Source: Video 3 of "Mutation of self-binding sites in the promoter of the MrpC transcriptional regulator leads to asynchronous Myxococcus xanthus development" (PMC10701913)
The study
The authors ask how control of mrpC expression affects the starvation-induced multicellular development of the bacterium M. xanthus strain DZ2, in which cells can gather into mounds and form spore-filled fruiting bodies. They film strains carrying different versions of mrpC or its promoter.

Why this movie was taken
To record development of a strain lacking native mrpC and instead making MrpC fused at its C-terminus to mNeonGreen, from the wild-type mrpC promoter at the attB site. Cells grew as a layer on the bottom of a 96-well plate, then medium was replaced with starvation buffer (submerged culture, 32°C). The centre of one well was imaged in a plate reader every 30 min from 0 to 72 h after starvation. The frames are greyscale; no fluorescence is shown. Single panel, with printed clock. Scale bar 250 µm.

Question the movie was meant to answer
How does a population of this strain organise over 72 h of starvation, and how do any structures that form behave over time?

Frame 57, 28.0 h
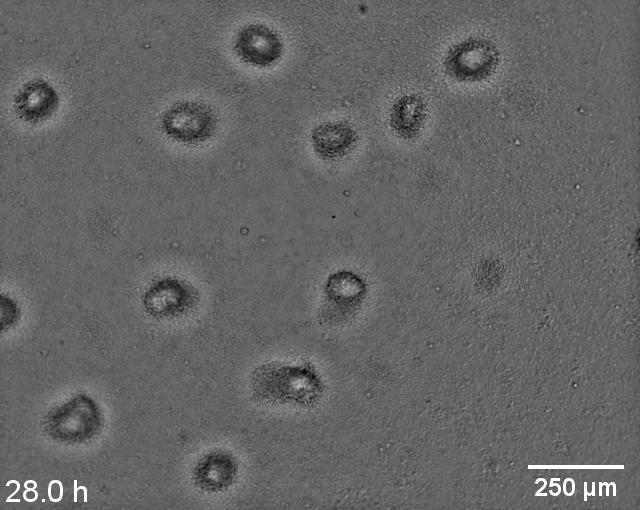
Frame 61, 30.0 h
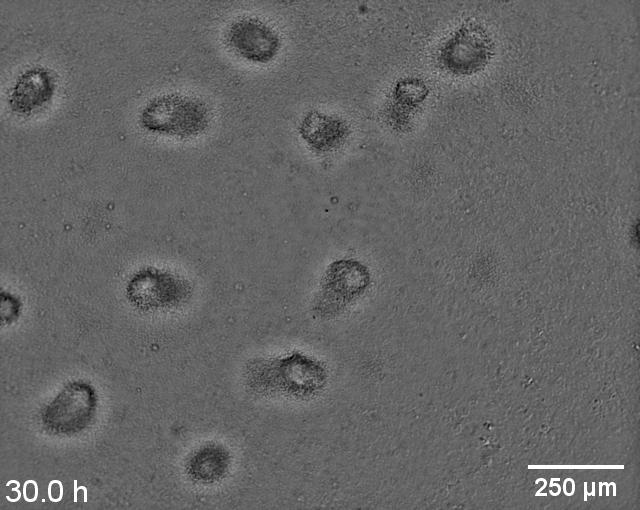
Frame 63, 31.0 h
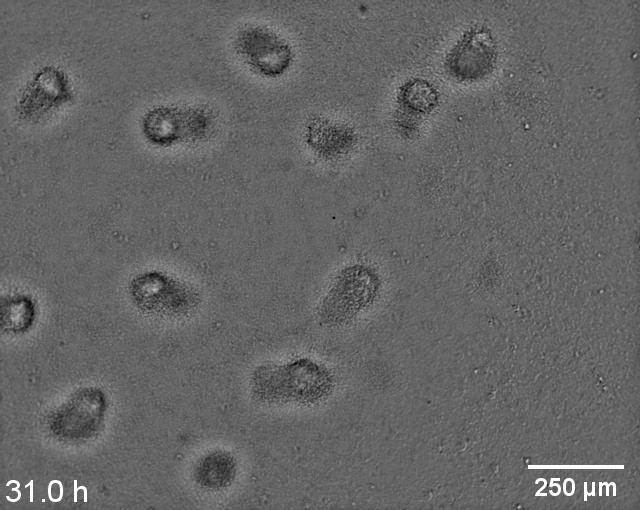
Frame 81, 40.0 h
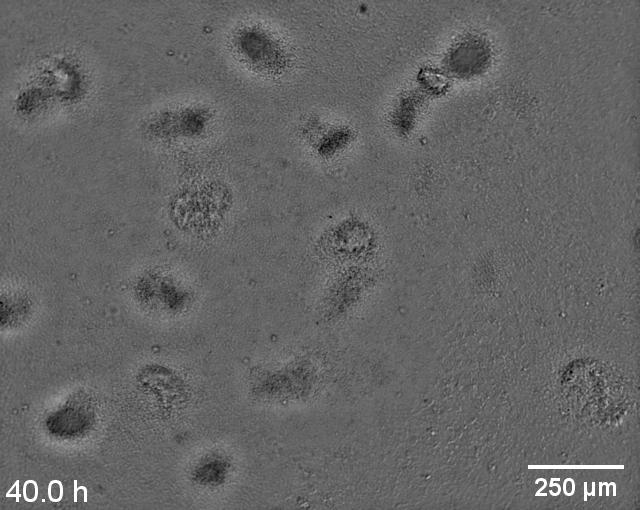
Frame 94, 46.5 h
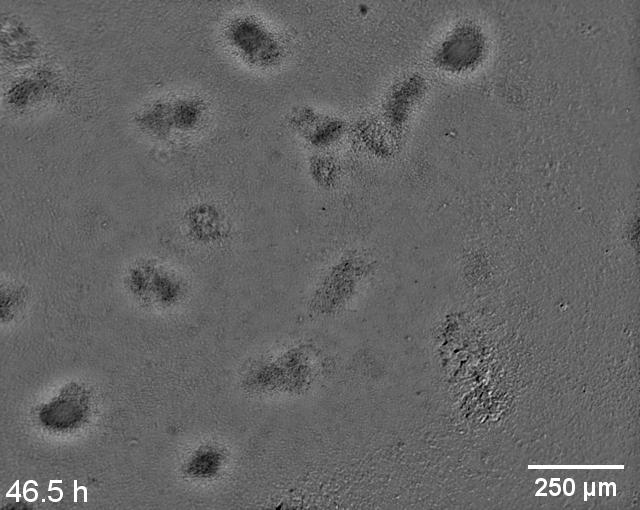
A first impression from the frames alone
Mature mounds divide into a cohesive travelling swarm and a stationary remnant. Frames show domed mounds becoming lopsided from about 26-28 h, then a ringed head separating from a dark granular body that keeps its place and lobes to 72 h. The mound neither disperses completely nor moves as a whole. Established: developing M. xanthus cells diverge into spores, lysing cells and peripheral rods. Inference: a mound may physically separate two cell states, with motile cells leaving as a group and less motile, matrix-held or sporulating cells staying. The background does not explain a clean head/remnant split. Imperfect MrpC control by the fusion is possible but untested here, and unlabelled study movies include both stable and roaming mounds.

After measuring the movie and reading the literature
Bacterial mounds split into travelling and stationary parts
In 4 of 11 mounds followed in one well, part of a starving bacterial mound crawled away as a swarm while the rest stayed as a fixed dark remnant, which is the 'developmental swarm' behaviour that the source paper itself discovered, named, explained and illustrated with this movie.

Starving Myxococcus xanthus cells heap into mounds that normally settle as spore-filled fruiting bodies. The first reader saw most mounds in this movie break into a moving head and a fixed remnant, and proposed that two cell states were separating. The event is real, but narrower than stated: 4 of 11 large mounds split cleanly, one sheds a head that soon disperses, four become lopsided or show only a brief head, and two show little separation (by eye).

Where it happens it is plain. Domed mounds at 24-25 h become lopsided from 26-28 h, a ringed head forms and wanders over or beside its mound, and it leaves at about 36-40 h. After removal of stage jitter, all 11 remnants shift less than 9 um between 47 and 72 h (correlation 0.90-1.00). Six tracked heads move at 0.38-0.54 um/min, against 0.015-0.026 for five remnants. Drift, focus or splicing cannot do this.

The other movies agree with the paper. In the promoter-mutant movie S2 one fully visible mound and one at the edge shed swarms. None of 5 mounds in S1 or 6 in S4 does.

The source paper makes this its main finding. It names the groups 'developmental swarms', says they leave residual fruiting bodies, and cites this very movie. Fig. 3 already gives the comparison the first reader asked for: swarms are almost all rods with intermediate MrpC-mNeonGreen, while residual bodies have more and contain spheres. The Fig. S5D legend describes a swarm leaving a residual body in this strain, and Fig. 4 draws the model. That MrpC level causes the sorting remains untested: no cell was followed out of a mound, and the legend to Fig. S6A offers late arrival as another route.

I also tested whether the swarm drops its remnant along its path. Seven of 11 remnants extend more than 10 um outside the old mound by at least a tenth of their area, against 0 of 6 in S4. But only 2 of the 4 clean splits do; two of the seven may include later visitors; and one S1 mound does so without shedding anything. The idea is therefore open for mounds B and H and not a rule. My earlier claim that S2 splits much faster rested on one mound and is withdrawn. Verdict: real in part of the mounds, sensibly interpreted, already reported.

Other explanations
1. Imaging artefact (drift, focus, splicing): about 1%. Against: heads move while remnants in the same frames are fixed; no duplicates.

2. Whole-mound mobility as in P-WT: about 5%. For: one of 5 S1 mounds extends to 42% outside its earlier footprint with nothing leaving. Against: in the main movie a head leaves a separate fixed body in 4 of 11.

3. Late-arriving cells miss C-signal and leave, with MrpC level a consequence: about 15%. The authors themselves offer this in the Fig. S6A legend. Not testable from the movie.

4. Progressive deposition: a wandering swarm drops slow or sporulating cells along its path; about 12%. For: 7 of 11 remnants have at least 10% of their area more than 10 um outside the original mound (B, C, E, F, G, H, I); 0 of 6 in S4 do. Against: of the 4 clean splits only B (0.26) and H (0.38) do; A (0.08) and J (0.01) do not. E and F may include patches left by later visiting swarms. One of 5 in S1 also does (0.35) without a swarm. Two of 6 in S2 do, probably because swarms lie beside them.

5. Heads are visiting swarms from outside: under 5% for first separations, since heads arise from the mound's own bright centre.

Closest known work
PMC10701913 (opened; source paper): same phenomenon, strain, movie and proposed mechanism, with MrpC and cell-shape data. What is left as new is minor: 6 of 11 remnants elongated, some heads disperse, and separation lasts hours where the text says 'suddenly' (for P-MUT).

PMC13484084 (opened; 2026 preprint, TodK inactivates MrpC): only a 2.6 kB record was available; no match for swarm, exit, mobile or leave.

PMC11559036 (not opened; search entry only): csgA and WT cells in mounds. Glaser and Higgs 2019, cited by the source for mobile aggregates, was not found and not read.

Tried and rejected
Frame-difference activity was not specific to swarming. Fixed-window remnant areas saturate and are not used as sizes. My earlier statement that the S2 exit is much quicker is withdrawn: the one in-view mound starts at about 35 h and clears at about 41-42 h, 6-7 h against 8-12 h here, too few for a comparison. Progressive deposition as a general rule was tested by footprint overlap and not upheld. Literature searches found no other report of mound splitting, in titles and openings only.

